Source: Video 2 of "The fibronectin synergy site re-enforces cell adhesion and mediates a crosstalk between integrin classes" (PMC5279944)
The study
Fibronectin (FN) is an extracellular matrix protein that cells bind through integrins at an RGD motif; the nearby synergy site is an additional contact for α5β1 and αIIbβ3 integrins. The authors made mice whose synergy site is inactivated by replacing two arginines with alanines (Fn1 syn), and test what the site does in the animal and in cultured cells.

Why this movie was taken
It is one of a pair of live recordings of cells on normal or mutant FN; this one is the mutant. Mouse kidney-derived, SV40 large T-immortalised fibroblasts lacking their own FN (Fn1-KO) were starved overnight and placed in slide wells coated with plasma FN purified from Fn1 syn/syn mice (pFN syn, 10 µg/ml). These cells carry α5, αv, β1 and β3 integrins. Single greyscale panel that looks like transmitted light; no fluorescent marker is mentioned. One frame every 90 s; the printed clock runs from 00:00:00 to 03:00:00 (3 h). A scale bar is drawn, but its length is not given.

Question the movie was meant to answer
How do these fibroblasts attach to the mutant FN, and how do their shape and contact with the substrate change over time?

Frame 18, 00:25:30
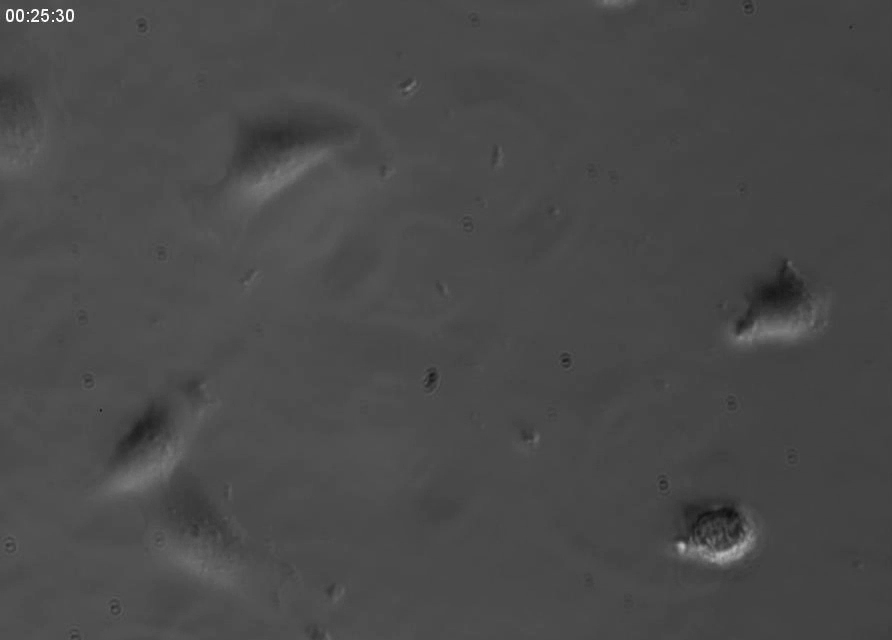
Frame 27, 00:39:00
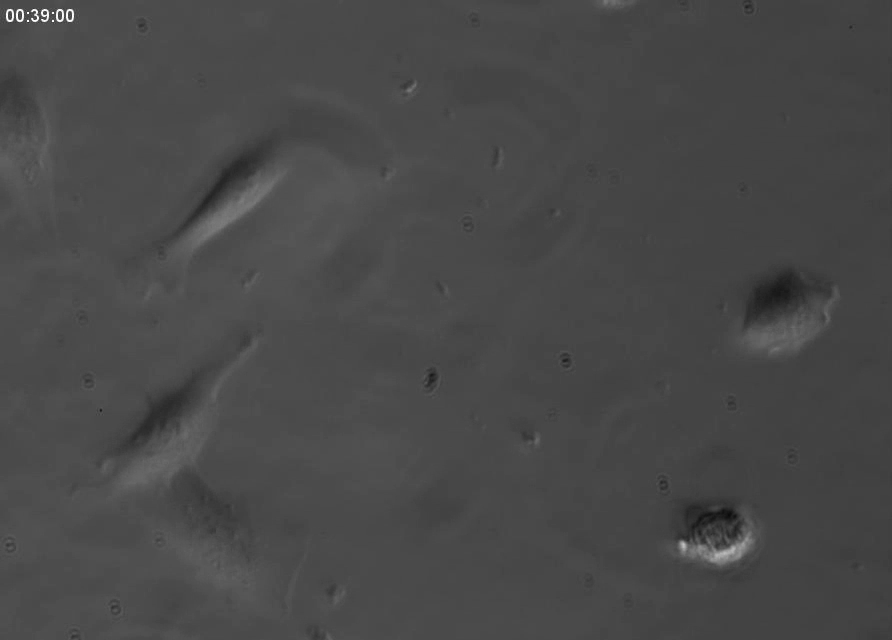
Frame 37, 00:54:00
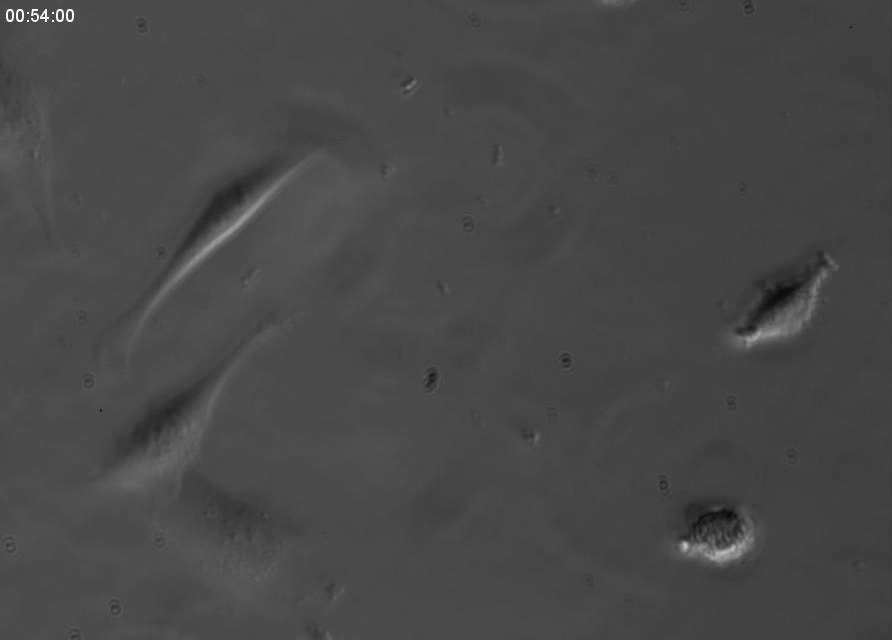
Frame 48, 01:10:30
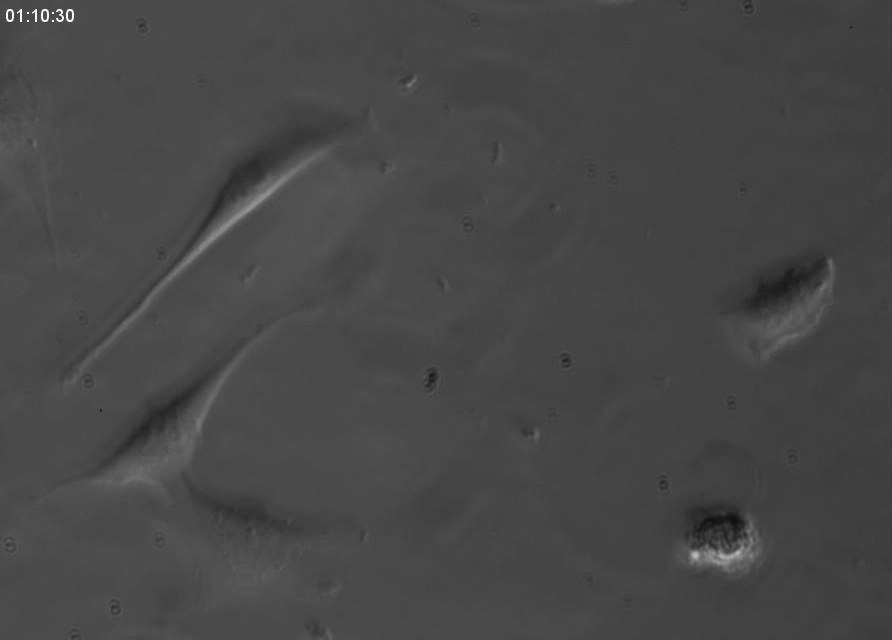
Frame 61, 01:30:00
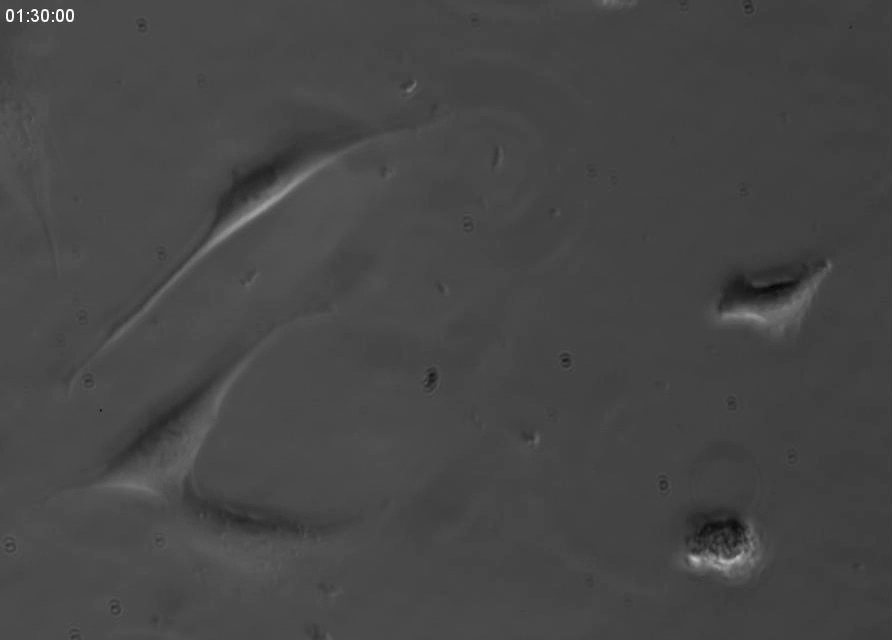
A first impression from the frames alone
Repeated spread-and-collapse cycles with a possible recurring rhythm, in one cell while its neighbours stay stretched. Frames: the cell alternates between a low-contrast, soft-edged state (about 00:36, 01:06-01:12, 01:31:30, 01:57, 02:28:30-02:33) and a steep-sided, knobbed or spiky rod (about 00:54, 01:21-01:27, 01:48-01:52:30, 02:03, 02:37:30). This looks like repeated switching, with roughly 25-35 min between successive soft states; the contact sheets sample it unevenly, so a true period is not established. Established: cells can show contractility oscillations when RhoA/myosin activity and adhesion strength are poorly balanced, and the synergy site is thought to strengthen the α5β1-FN bond under load. Inference: adhesions may support spreading until myosin load rises, then release together, giving a relaxation-type oscillator. A sick or prophase-like cell, or a cell with unusual integrin levels, is the main alternative. The study background speaks of spreading, not of cycling.

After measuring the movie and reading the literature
One fibroblast repeatedly contracts and re-spreads, without proven rhythm
On fibronectin lacking its synergy site, one of four tracked spreading fibroblasts drew itself up and flattened again at least five times in about two hours at uneven intervals, a behaviour the source paper already describes as cycles of binding and release.

Two limits come first. Neither a rhythm nor a mutation effect is shown, and the proposed myosin-adhesion oscillator cannot be tested here because nothing reports myosin, RhoA or adhesions.

What is seen is one fibroblast that does not settle. After landing on fibronectin without a working synergy site, three of the four tracked spreading cells extend and stay extended. The fourth, at the right, flattens, draws up into a thick, steep-sided, knobbed body and flattens again. Edge steepness gives five large peaks, at 31.5, 54, 87, 111 and 126 min, and five to seven for any cut-off tried. The dead cell and fixed debris do not follow these changes, so focus and lighting are not responsible. One neighbour, topA, has three smaller fluctuations at low cut-offs, so it is not perfectly quiet.

'Collapse' overstates it. With a tight outline, area is 6-22% lower at each of the five peaks than in the soft state before it (high-passed correlation with steepness -0.60). A looser, clipped mask showed no relation (r=-0.09). The cell keeps its place and leaves fine spikes outside its retracting edge, like retraction fibres. I infer that some attachments hold while the body contracts, rather than all letting go together.

The intervals run from 15 to 33 min. The best repeat lag, 25.5 min, is no better than a random process with the same short memory (p=0.11; 0.055 when the weaker late part is dropped), and the periodogram agrees (p=0.52).

Repeated cycling occurs in 1 of 4 Fn1-KO cells on mutant fibronectin and 0 of 6 living tracked cells on normal fibronectin (p=0.40). No pKO-β1 cell on mutant fibronectin cycles repeatedly (0 of 6, Video 4). Single contraction-and-recovery episodes appear on normal fibronectin in Video 3, with blebbing. Cell-to-cell variation therefore remains a strong rival.

The source paper already states that the movies 'revealed unstable adhesions consisting of several cycles of binding and release from the substrate'. Its stills stop at 60 min and follow mainly another cell late on. What this check adds is narrow: the sustained cycling is in one cell, is irregular, continues after average area and focal adhesions are similar on both substrates, and looks like contraction with partial anchorage. Oscillating protrusion on fibronectin is known in melanoma cells (PMC5436877).

A decisive test would score many fields on both fibronectins blind, with paxillin and a myosin reporter and mild contractility inhibitors.

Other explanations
Probabilities overlap, as rivals 1 and 3 concern why the cell contracts.
1. Cell-to-cell heterogeneity or a stressed cell, unrelated to the mutation (about 35%). For: 1 of 4 cells; contracted or blebbing cells recover on normal FN in Video 3; surface β3 is low and broadly spread in Fn1-KO cells, so cells may differ (inference). Against: it stays active and enlarges to 3 h, with no death in the movie.
2. Relaxation oscillator with a preferred period (about 5%). For: borderline 25.5 min lag in frames 12-90 (p=0.055). Against: p=0.11-0.52 otherwise, uneven intervals.
3. Ordinary tail/front retraction during migration (about 10%). For: a long protrusion extends right in about frames 86-98 and is lost. Against: the whole cell thickens at peaks and stays in place.
4. Premitotic rounding (below 3%). Against: no rounding or division by 3 h; Video 3 shows one smooth rounding then division. What follows 3 h is unseen.
5. Focus or illumination artefact (below 2%). Against: dead cell and debris do not co-vary.

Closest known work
PMC5279944 (source; passages opened): nearest. It reports cycles of binding and release from these movies. What is left as new is only the count (1 of 4 cells), the uneven timing, the persistence past 60 min and the signs of partial anchorage.
PMC5436877 (passages opened): melanoma cells on FN-coated posts have persistent, random or oscillatory lamellipodia, with FN level and ROCK inhibition changing behaviour; a Rac/Rho-matrix model oscillates. Same class; differs in opposed lamellipodia, cell type and topography.
PMC9265582 (passages opened): keratinocytes on pFNsyn adhere and spread similarly; no cycling in the passage returned.
PMC4728310, PMC11378911, PMC13646499 (not opened; search abstracts only): integrin-dependent repression of contractility, and excitable Rho contraction pulses; leads only.

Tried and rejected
Fixed period: autocorrelation and periodogram against AR(1) surrogates, not significant. Focus/illumination: rejected by dead-cell and debris controls. First masks clipped the cell and were too loose, giving no area relation (r=-0.09); a larger region and tighter mask gave -0.60 after high-pass. Peak cut-off varied from 0.2 to 0.6 on 25 hand-tracked objects in four movies: the right-hand cell always leads (5-7 peaks), next is topA in the same movie (3 at 0.2-0.3). Tracking boxes in crowded places (Video 1 'top', 'rightlow') include neighbours, so their peaks are unsure. Mutation effect by counts: Fisher p=0.40 and 0.45. Not possible here: more fields, replicate movies, myosin/RhoA/paxillin imaging, inhibitors, and what happens to the cell after 3 h. No repeated or spliced frames seen.

